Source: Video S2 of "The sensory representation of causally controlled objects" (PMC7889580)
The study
The authors train head-fixed mice, free to run on a wheel, on a brain machine interface. Calcium signals from two small cortical regions, imaged in real time, set the position of a visual cursor; holding it at a target for 300 ms counts as a hit, and a soya milk reward follows 1 s later. They study how such control is learned and how the cursor is represented in cortex.

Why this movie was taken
It shows activity across the dorsal cortex averaged around hits, not a single trial. Mice express GCaMP6s in CaMKII+ pyramidal neurons; widefield imaging is through the intact skull at 40 Hz, without hemodynamic correction. Colour is dF/F (%), from purple (0) through yellow (about 0.5) to dark red. Blue box: control region 1; green box: control region 2, both placed over frontal motor areas; the cursor depends on the difference between them. The printed clock gives seconds from the hit (0 = hit), from -2.525 to 4.975 s, 0.025 s per frame. No spatial scale bar.

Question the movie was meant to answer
How does activity in the two control regions and in the rest of the dorsal cortex change before, at and after a target hit?

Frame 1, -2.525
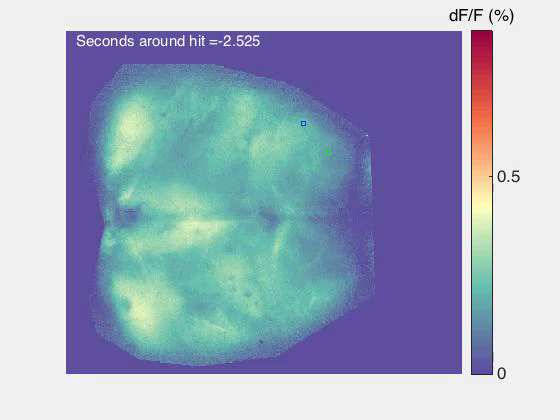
The system is the dorsal cortex of a behaving mouse, both hemispheres in view, with frontal motor areas at one end and visual cortex at the other. Pyramidal neurons carry GCaMP6s, which brightens when spiking and synaptic input let calcium in. It rises over tens to hundreds of milliseconds and decays more slowly, so each pixel reports a smoothed sum over many cells and their processes. Without hemodynamic correction, blood volume also shapes the slower signals.

The experiment closes a loop: the difference between two small frontal populations in one hemisphere moves a cursor, the eyes send the cursor's position to visual cortex, and reward follows success. The movie asks which areas change around a hit.

About 2.5 s before the hit, the cortex is modestly active, with no focal frontal peak. Signal is highest, near 0.4%, in both posterolateral patches, probably visual cortex, and along the posterior midline, probably retrosplenial cortex. This would fit an animal viewing the cursor or running, though one frame cannot separate these. Both control regions sit near 0.2% or below, without the strong imbalance expected to drive the cursor to target. Because this is an average, activity not time-locked to hits largely cancels.

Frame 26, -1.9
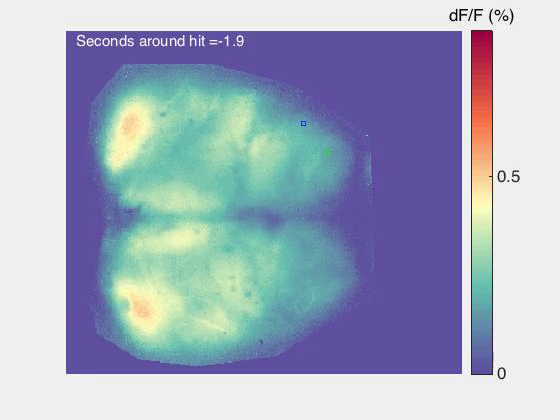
Visual cortex becomes more active in both hemispheres, within a broader posterior rise, while the frontal control regions stay quiet. The centres of the two posterolateral patches climb from about 0.36% to 0.47%, mostly in the first 0.3 s, then level off. That onset is plausible for GCaMP6s following a step up in population firing, and the plateau suggests sustained drive rather than one brief volley.

Retrosplenial tissue flanking the midline climbs with it, from about 0.3% to 0.35-0.38%, and lateral posterior cortex also gains, whereas lateral frontal cortex dims slightly in both hemispheres. The rise is therefore neither purely visual nor cortex-wide. Visual input such as the cursor, or a running- or arousal-related gain across posterior cortex, would both fit; the average cannot separate them. Somatosensory and adjoining motor cortex keep strengthening after visual cortex has levelled off, perhaps with movement.

Control region 1 slips from about 0.19% to 0.15% and region 2 holds near 0.17%, so no strong imbalance has yet formed. The midline itself and a thin streak beside it fade, probably reflecting vessels and blood volume at least in part.

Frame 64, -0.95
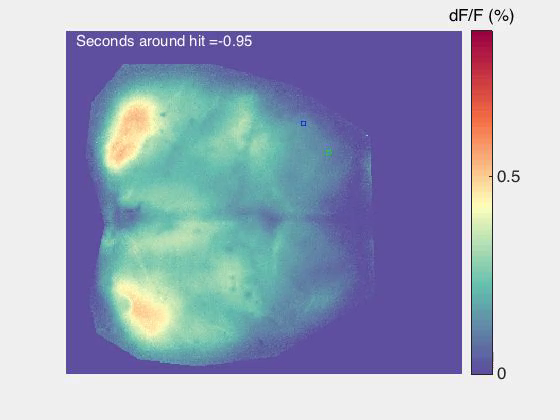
Visual cortex strengthens further and then partly relaxes, while much of the rest of the dorsal cortex ends quieter. Both visual patches widen and climb from about 0.47% to 0.56% by -1.4 s, hold briefly, then fall back to about 0.5% after -1.25 s, still broader than at the start. The earlier plateau was therefore only a pause in a slower rise.

Somatosensory cortex peaks earlier, near -1.7 s, and then declines, followed by retrosplenial and frontal cortex, so visual cortex now stands out more. That separation favours visual drive, perhaps from the cursor, over a general arousal increase, though locomotion can also raise visual cortical gain. Greater blood volume, absorbing light, could add to the dimming. A sharp-edged midline flash between about -1.3 and -1.15 s follows vessel-like lines, so it is probably brain or vessel movement rather than a retrosplenial burst.

The control regions sink on different schedules. Region 1 drops first, to about 0.11% by -1.6 s, and then stays there; region 2 holds near 0.17% until about -1.7 s and only then falls to 0.11%. Region 2 therefore leads by about 0.04% for a time, but the two are level at the end. The activity that wins the hit, at least in this average, must probably emerge within the final second.

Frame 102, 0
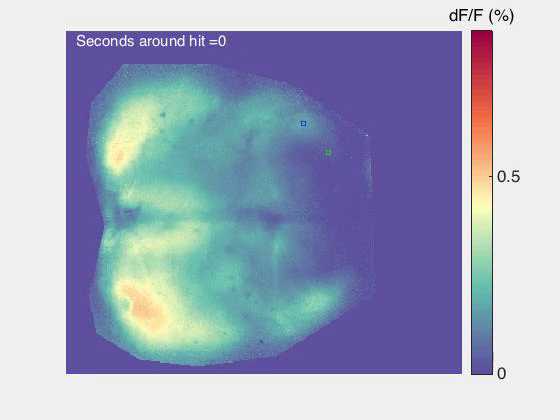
The frontal cortex now produces the imbalance that wins the hit, mainly by quieting control region 2. Continuing its earlier decline, region 2 falls from about 0.11% to 0.07% by -0.5 s and to about 0.05% by -0.3 s, where it stays. Region 1 hovers between 0.10% and 0.12% and then recovers to about 0.14%. The gap opens from about -0.9 s, reaches 0.06% by -0.3 s, as the 300 ms hold begins, and 0.09% at the hit. Aligning to hits guarantees some such difference, but not its spatial extent: medial frontal cortex dims in both hemispheres, most on the control-region side where part of it nears zero, and a lateral frontal patch roughly mirroring region 1 brightens from about 0.14% to 0.25%. Wide, bilateral motor networks thus shift together, perhaps through callosal or shared thalamic input. Reduced firing with slow GCaMP decay could explain the dimming; blood volume may contribute.

Visual cortex sags to about 0.4% in both hemispheres by -0.6 s and then divides: opposite the control regions it recovers to nearly 0.5%, while on their side it sinks further to 0.37% and barely recovers. Retrosplenial cortex also rebounds while somatosensory cortex stays dim. This late posterior rise would fit the cursor nearing its target, though running or arousal could contribute.

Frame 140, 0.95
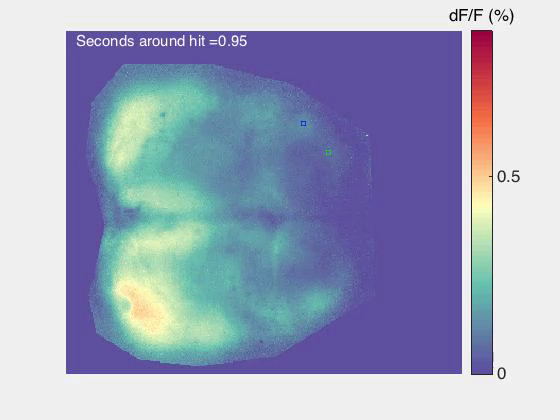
The frontal networks hold the winning pattern after the hit and relax only late in the wait for reward. Control region 1 stays near 0.15% until about 0.7 s, then slips to 0.11%; the lateral frontal patch in the other hemisphere does the same, from about 0.25% to 0.19%; region 2 lifts only from about 0.05% to 0.07%. The gap of 0.09% therefore outlasts the hit by more than half a second before narrowing to 0.04%, so it is not switched off at the hit. Slow GCaMP6s decay could stretch a faster change in firing.

Visual cortex holds briefly, then falls by about 0.6 s to 0.40% opposite the control regions and 0.36% on their side. Loss of the cursor could contribute: in another recording from this study it is no longer displayed just after a hit. Visual cortex then rebounds to 0.47% almost only opposite the control regions, while retrosplenial cortex recovers modestly in both hemispheres. As reward is not yet due, this may reflect anticipation, arousal or some other lateralised input, but not consumption. Sharp streaks near 0.15-0.325 s follow vessel-like lines, probably from brain movement or blood volume.

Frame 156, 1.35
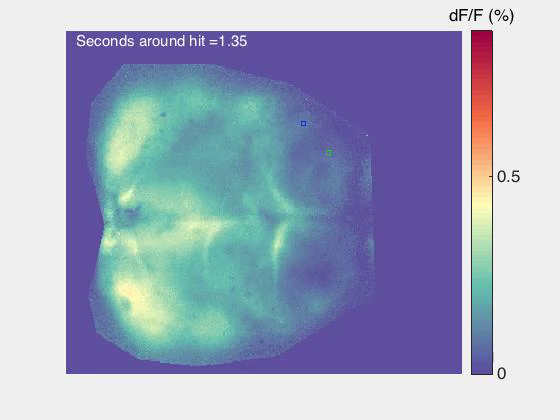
The cortex begins to shift from the waiting state to a reward-related state. Reward is due at 1 s, but little changes until about 1.2 s. A lateral patch behind control region 1 then rises first, to nearly 0.25% at its centre, with the sensorimotor cortex just medial to it following to 0.17%; sensorimotor cortex in the other hemisphere only starts to move at the very end, from about 0.18% to 0.2%. The mouse is probably responding to the delivery with face or body movement, with a delay plausible for reaction time plus the GCaMP6s rise. Licking itself may come later: in another recording from this study, lick bouts seldom began within 2.5 s of a hit.

Bright, sharp lines along the midline and its branches appear near 1.275 s and are strong by 1.35 s. They follow vessels, so they probably report brain movement or blood-volume change during that behaviour, which could also contribute to the rise.

Control region 1 falls to about 0.08% and its opposite lateral frontal patch to 0.12%, while region 2 stays near 0.07%, so the winning imbalance is essentially gone. Visual cortex opposite the control regions falls from about 0.47% to 0.39%, reducing the asymmetry between hemispheres as visual or anticipatory drive perhaps wanes.

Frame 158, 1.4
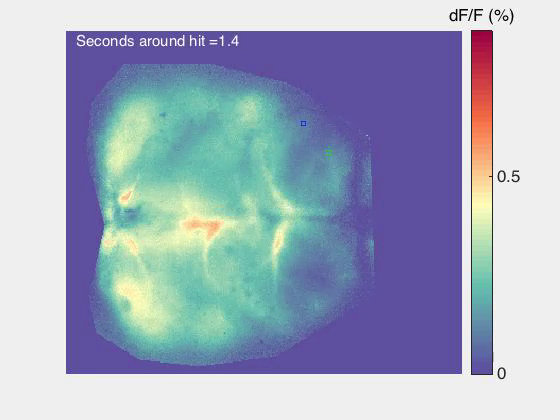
The reward-related state now spreads abruptly across both hemispheres, reaching retrosplenial and medial frontal cortex. Within 50 ms, one of the fastest changes in this average, tissue flanking the posterior midline rises from about 0.3% to 0.35-0.38%, sensorimotor cortex in both hemispheres gains about 0.06%, and the lateral patch behind control region 1 passes 0.3%. Visual cortex stays flat, so visual input is unlikely to drive this. A broad step also occurs at about this time in the study's other hit-aligned average, which points to something tied to reward delivery: body movement, arousal or the reward itself.

The steepest change follows the midline and its branches, where signal climbs from about 0.36% to 0.5%. Such sharp lines match large veins better than cell populations. Blood absorbs light, so brightening would mean less blood in the path or a shifted vessel edge. Activity-driven dilation is usually slower and would darken them; brain movement during licking or running, or vessel constriction as seen in medial frontal cortex at locomotion onset (PMC12119086), would fit better. This could also inflate the retrosplenial rise.

Region 2 jumps to about 0.12%, while region 1 stays near 0.09%, so the imbalance has just reversed from the winning pattern.

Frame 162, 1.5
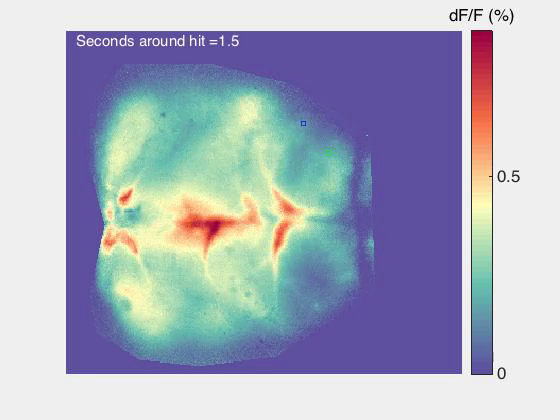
The reward-related state keeps building at a fairly steady pace, and now clearly includes medial frontal cortex on the control-region side. Control region 2 rises from about 0.12% to 0.19%, while region 1 gains only to about 0.115%, widening the reversal of the winning pattern. The mirror-image frontal cortex stays dimmer, so this recruitment is lopsided. Somatosensory and motor cortex reach 0.3-0.35%, and the lateral patch behind region 1 about 0.4%, while visual cortex holds at 0.35-0.39%. That combination fits a reward-triggered body movement or arousal better than cursor vision.

Retrosplenial cortex flanking the midline rises to 0.45-0.5%, a diffuse halo that probably includes real pyramidal activity: the study's other hit-aligned average shows a similar retrosplenial rise at this time without any sharp midline lines. The core climbs from about 0.5% to nearly 0.8%, and its sharp edges and branches still suggest displaced blood or brain movement along veins, or possibly skull sutures. Without hemodynamic correction, the two contributions cannot be fully separated here.

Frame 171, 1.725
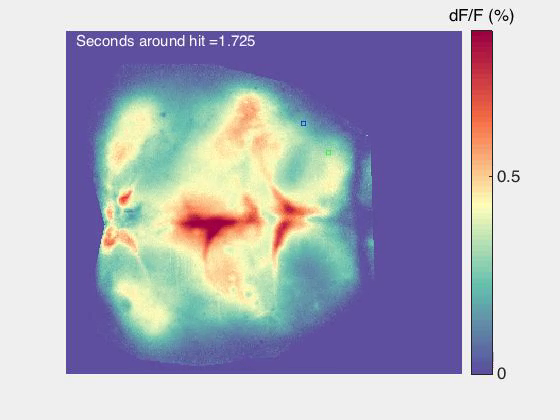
Body-related sensorimotor cortex becomes strongly and focally active as the reward-related state intensifies. The lateral patch behind control region 1 climbs from about 0.4% to 0.55%, a second focus medial to it passes 0.5%, and a broad patch nearer the midline in the other hemisphere reaches nearly 0.5%. These diffuse foci look like pyramidal populations, probably face and limb areas engaged by posture, facial movement or running; without a map or behavioural record, body parts cannot be assigned.

The midline core reaches the top of the scale by about 1.55 s and stays there, so its true peak is hidden. The frontal branches and the retrosplenial halo peak around 1.6 s and then recede slightly, while the sensorimotor patches keep rising. These different time courses support a separate, at least partly vascular or movement-related, midline source, and show that the halo follows it more closely than it follows sensorimotor cortex.

Control region 2 rises to about 0.32%, while region 1 reaches only 0.19%, widening the reversed imbalance. Opposite frontal cortex remains dim. Visual cortex strengthens modestly on the control-region side, from about 0.35% to 0.42%, and hardly on the other, perhaps through arousal or locomotor gain.

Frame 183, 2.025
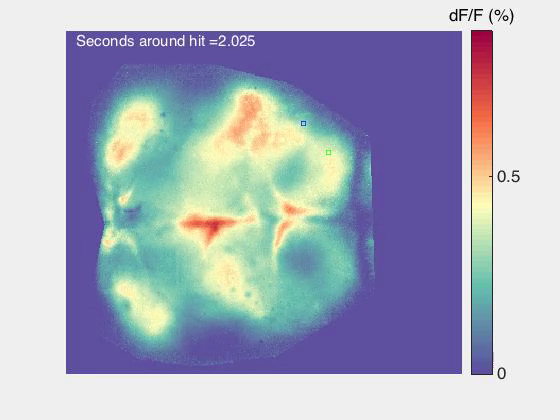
The reward-related response narrows to a few sensorimotor, frontal and visual territories while the midline component collapses. The midline core drops from saturation to about 0.7%, mostly after 1.875 s, and its diffuse retrosplenial halo falls from about 0.47% to 0.33%. The lateral sensorimotor patch behind control region 1 outlasts it, holding near 0.55%, and activity spreads forward to a motor focus beside region 1, which climbs from about 0.35% to 0.44%. This strengthens the case that the midline has a separate, partly vascular or movement-related source.

Sensorimotor cortex in the other hemisphere fades from about 0.47% to 0.42%, so the response becomes more lopsided, perhaps reflecting asymmetric posture or movement. Tissue between the active areas also dims; falling activity could explain this, as could rising blood volume, which typically follows neural activity by about a second.

Control region 2 reaches about 0.38%, and region 1 rises faster, to 0.27%, so both now join the response, with the reversed imbalance intact. Visual cortex holds near 0.44% on the control-region side and 0.39% on the other.

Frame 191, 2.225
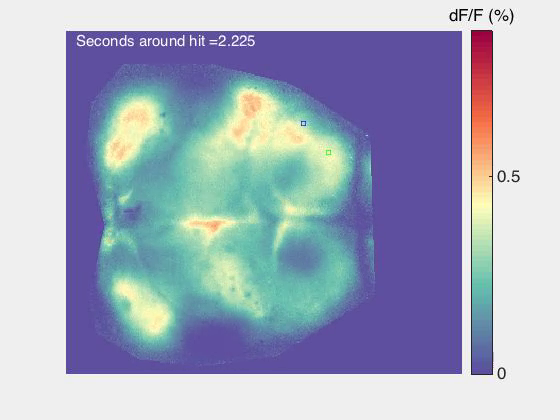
The reward-related response is waning across most of the cortex, but not in its frontal and visual territories. The lateral sensorimotor patch behind control region 1 shrinks from about 0.55% to 0.5% and loses its medial part. Sensorimotor cortex in the other hemisphere drops from about 0.42% to 0.35%. Body movement may be easing, with GCaMP6s decay smoothing the fall; rising blood volume could add to it.

A small motor focus just behind and medial to control region 1 instead edges up to about 0.46%, so activity shifts forward, perhaps toward networks that prepare or sustain licking. Control region 2 stays near 0.38% while region 1 climbs to 0.3%, so the reversed imbalance persists but narrows. Visual cortex holds near 0.45% on the control-region side and 0.4% on the other, so the dimming is not one uniform cortex-wide signal.

The midline core falls to about 0.5%, and its frontal branches to 0.35-0.4%. GCaMP6s decay could be this fast, so their sharp shape, rather than their speed, still points to a vascular or movement-related contribution.

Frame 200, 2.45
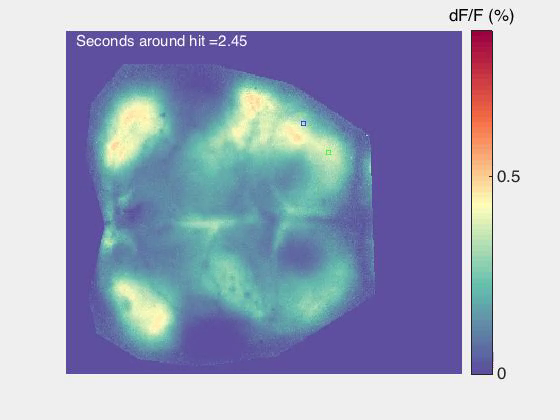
The reward-related response contracts toward the lateral frontal motor networks and visual cortex as the medial cortex loses its signal. Retrosplenial tissue falls from about 0.24% to 0.13%, and sensorimotor cortex opposite the control regions from about 0.35% to 0.25%. Retrosplenial tissue is now well below its level before the reward response, about 0.28% or above. Indicator decay alone should not undershoot, so firing has probably dropped below its earlier level, or blood volume has risen and absorbs more light. The midline core holds near 0.5% until about 2.3 s, then sinks to 0.3%, as its branches fade too.

The motor focus beside control region 1 stays near 0.45% while the lateral patch behind it weakens slightly. A mirror-image lateral frontal patch now stands out near 0.27%. In other work, silencing lateral frontal areas such as tongue-jaw motor cortex impairs contralateral licking (PMC6859494), so this bilateral pair may support reward consumption. Control region 2 dips to about 0.36%, only slightly above region 1 at 0.31%, narrowing the reversed imbalance. Visual cortex loses only 0.01-0.03%, ruling out a uniform loss of signal.

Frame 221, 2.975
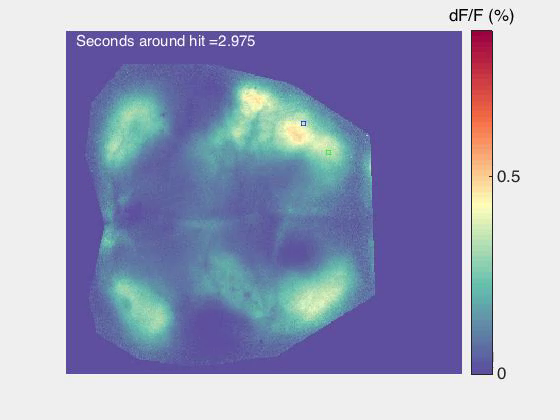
The cortex shifts from a broad reward-related state to a bilateral lateral frontal motor one, while visual or locomotor drive fades. Licking is a likely cause: in another recording from this study, lick bouts most often began 3-4 s after a hit. Visual cortex, the last posterior territory to hold up, now declines steadily, from about 0.42% to 0.27% on the control-region side and from 0.39% to 0.28% on the other. Less visual input, less running, falling arousal or more light-absorbing blood could each explain this.

The motor focus beside control region 1 stays near 0.44% and stands out as its surroundings dim. Its mirror-image patch climbs from about 0.27% to 0.36%, slightly faster after 2.7 s. This rise against a falling background cannot be lingering GCaMP6s decay, so fresh, increasingly bilateral firing is likely. The lateral sensorimotor patch dips until about 2.75 s, then begins to recover.

Retrosplenial cortex sinks to about 0.06%, and the midline line fades to 0.13%. Region 2 slips to about 0.335% as region 1 rises to 0.345%, so the reversed imbalance closes near 2.85 s and the two regions end level.

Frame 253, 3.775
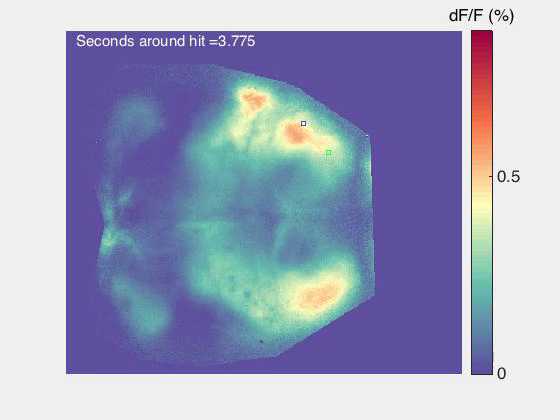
The cortex now divides into an active front and a quiet back, as reward consumption probably continues while visual drive withdraws. Visual cortex falls steadily from about 0.27% to 0.09% on the control-region side and to 0.16% on the other, perhaps through lost visual input or less running. The lateral frontal motor patches strengthen instead: the focus beside control region 1 climbs from about 0.44% to over 0.5%, its mirror image from 0.36% to nearly 0.5%. The lateral sensorimotor patch recovers from its earlier weakening to above 0.5%. Renewed, bilateral firing fits sustained licking better than lingering indicator signal.

More medial sensorimotor cortex stays dim until about 3.25 s, then rises toward 0.2-0.25%, fastest between 3.5 and 3.65 s, so activity spreads again, perhaps with body movement. Sharp midline lines return with that step, suggesting a movement or vascular contribution. Falling blood volume could aid the rise, but a global change cannot explain the opposite trends front and back. The two control regions rise together to about 0.4% and 0.38%; region 1 leads by at most 0.045%, about half the gap at the hit, so this state is largely shared rather than cursor-like.

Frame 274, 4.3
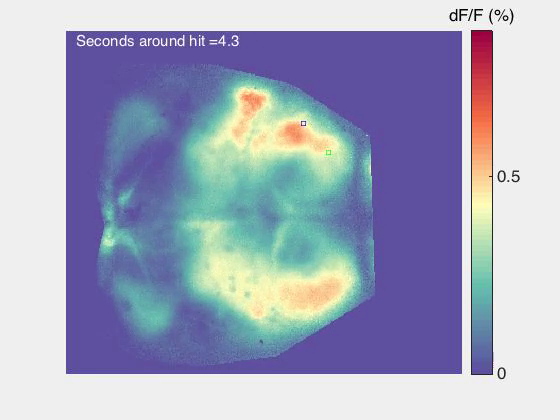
Sensorimotor cortex now joins the lateral frontal motor areas in both hemispheres, so the licking-like state broadens toward a body-wide one, perhaps as the mouse resumes running or shifts posture; in another recording from this study, wheel movement picked up 3-5 s after hits, alongside licking. Opposite the control regions it climbs fairly steadily from about 0.25% to 0.4%, and on the control-region side from about 0.2-0.25% to 0.3-0.35%. The lateral sensorimotor patch extends medially at above 0.5%. The frontal foci, already active, strengthen little but widen, the mirror-image one most clearly, so new recruitment lies mainly behind them. A sustained rise this late needs fresh firing or falling blood volume; it cannot be leftover GCaMP6s signal.

The frontal midline branches brighten by 3.95 s, fade by 4.025 s, then return, while neighbouring cortex keeps rising. That mismatch supports brain movement or vessels as their separate source.

Visual cortex reaches its lowest level near 3.9 s, about 0.1% on the control-region side and 0.16% on the other, then edges up by 0.02-0.04%, so visual drive has not clearly returned. Both control regions stay similar, near 0.42%, without the winning imbalance.

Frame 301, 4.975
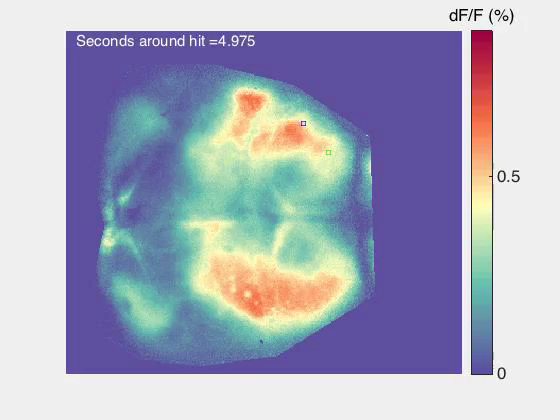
Sensorimotor cortex opposite the control regions now becomes the most extensive active territory, merging with the lateral frontal motor patch ahead of it. Signal there climbs from about 0.4% to nearly 0.55% by 4.625 s, pauses, then passes 0.55% at the end, with a posterior-lateral focus near 0.6%. The first reward response was stronger on the control-region side, so the lopsidedness has reversed. Probably a different movement is engaged, such as a posture shift or renewed running, alongside continued licking. The lateral foci on the control-region side stay near 0.6% and widen only slightly. Falling blood volume could add to the rise, but hardly explains its one-sidedness.

Midline lines strengthen, fade near 4.875 s and return, again suggesting a movement or vascular source. Visual cortex also begins to recover unevenly, from about 0.18% to 0.29% opposite the control regions but only from 0.13% to 0.165% on their side. This shares the side of the sensorimotor rise, so running- or movement-related gain is plausible; it remains well below its pre-hit level.

Both control regions end near 0.43-0.44%, well above their pre-hit level. By 5 s this network has not returned to baseline, and the shared activity does not recreate the winning imbalance.

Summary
The dorsal cortex is part of a closed loop: two frontal pyramidal populations move a cursor, vision returns its position, and success brings milk. From -2.5 to -1.4 s visual cortex rises from about 0.36% to 0.56%, at first within a broader posterior rise, while both control regions stay below 0.2%. The winning imbalance opens slowly from about -0.9 s and widens after -0.5 s, mainly as region 2 and medial frontal cortex fall towards zero while region 1 recovers to 0.14%. It holds until about 0.7 s after the hit and is gone by 1.35 s. From about 1.2 s, shortly after reward is due, the lateral sensorimotor cortex brightens, and at 1.35-1.4 s the response spreads abruptly to sensorimotor, medial frontal and retrosplenial cortex in both hemispheres. Sharp midline structures saturate by about 1.55 s, probably partly through vessels or brain movement. Medial signal collapses by 2.45 s, leaving lateral frontal and sensorimotor areas and visual cortex. Visual cortex then fades to about 0.1-0.16% by 3.775 s, while frontal and sensorimotor areas strengthen in both hemispheres to about 0.5-0.6% by 4.975 s, probably with licking and body movement.

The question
The movie answers this partly. Before the hit, visual cortex is active and the control regions are quiet; region 2 briefly exceeds region 1 (about -1.9 to -1.1 s), then falls below it, and by 0 s region 1 leads by 0.09%. Afterwards this difference shrinks (0.04% at 0.95 s), then reverses as region 2 rises first (1.4 to 1.725 s). The regions become level near 2.85 s and end together near 0.43-0.44%, while activity elsewhere moves from posterior to sensorimotor and frontal cortex. The spatial sequence is clear. Its causes are not: averaging hides single trials, hit alignment guarantees some imbalance, and cursor, licking and running are not shown. Blood signals are uncorrected, and in other work activity-independent GFP fluorescence changed by about 1% at locomotion onset (PMC12119086), as large as the whole scale here.

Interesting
First, the winning pattern extends beyond the control regions: medial frontal cortex dims on both sides and a lateral frontal patch opposite region 1 brightens. The study's other hit-aligned average, with differently placed control regions, also shows bilateral changes, with lateral frontal and sensorimotor cortex dimming in both hemispheres before the hit. The mouse may use a wide bilateral motor state, perhaps a movement, to win. I am fairly sure of the pattern, unsure of the cause. Comparing it with chance hits in passive replay, tracking movement and silencing the opposite patch would test this.

Second, visual cortex becomes stronger opposite the control regions from about -0.5 s, most clearly just before reward (0.95 s), and the asymmetry shrinks near reward. In another recording the cursor is no longer displayed just after a hit, so cursor location alone is unlikely to explain the later part; anticipation or lateralised arousal could. The other average is also brighter on that side throughout, so part may be a standing bias. Moving the cursor to the other visual field, or changing the reward delay, would separate these.

Third, sensorimotor activity favours the control-region side at 1.725 to 2.45 s, but is more extensive on the other side at 4.975 s. Different movements probably follow one another: in another recording lick bouts mostly begin 3-4 s after a hit, so the first response may be a reaction to reward delivery and the later one may include licking. The reversal is clear, the explanation a guess. Video of face and limbs, hemodynamic correction and omitted rewards would test it.

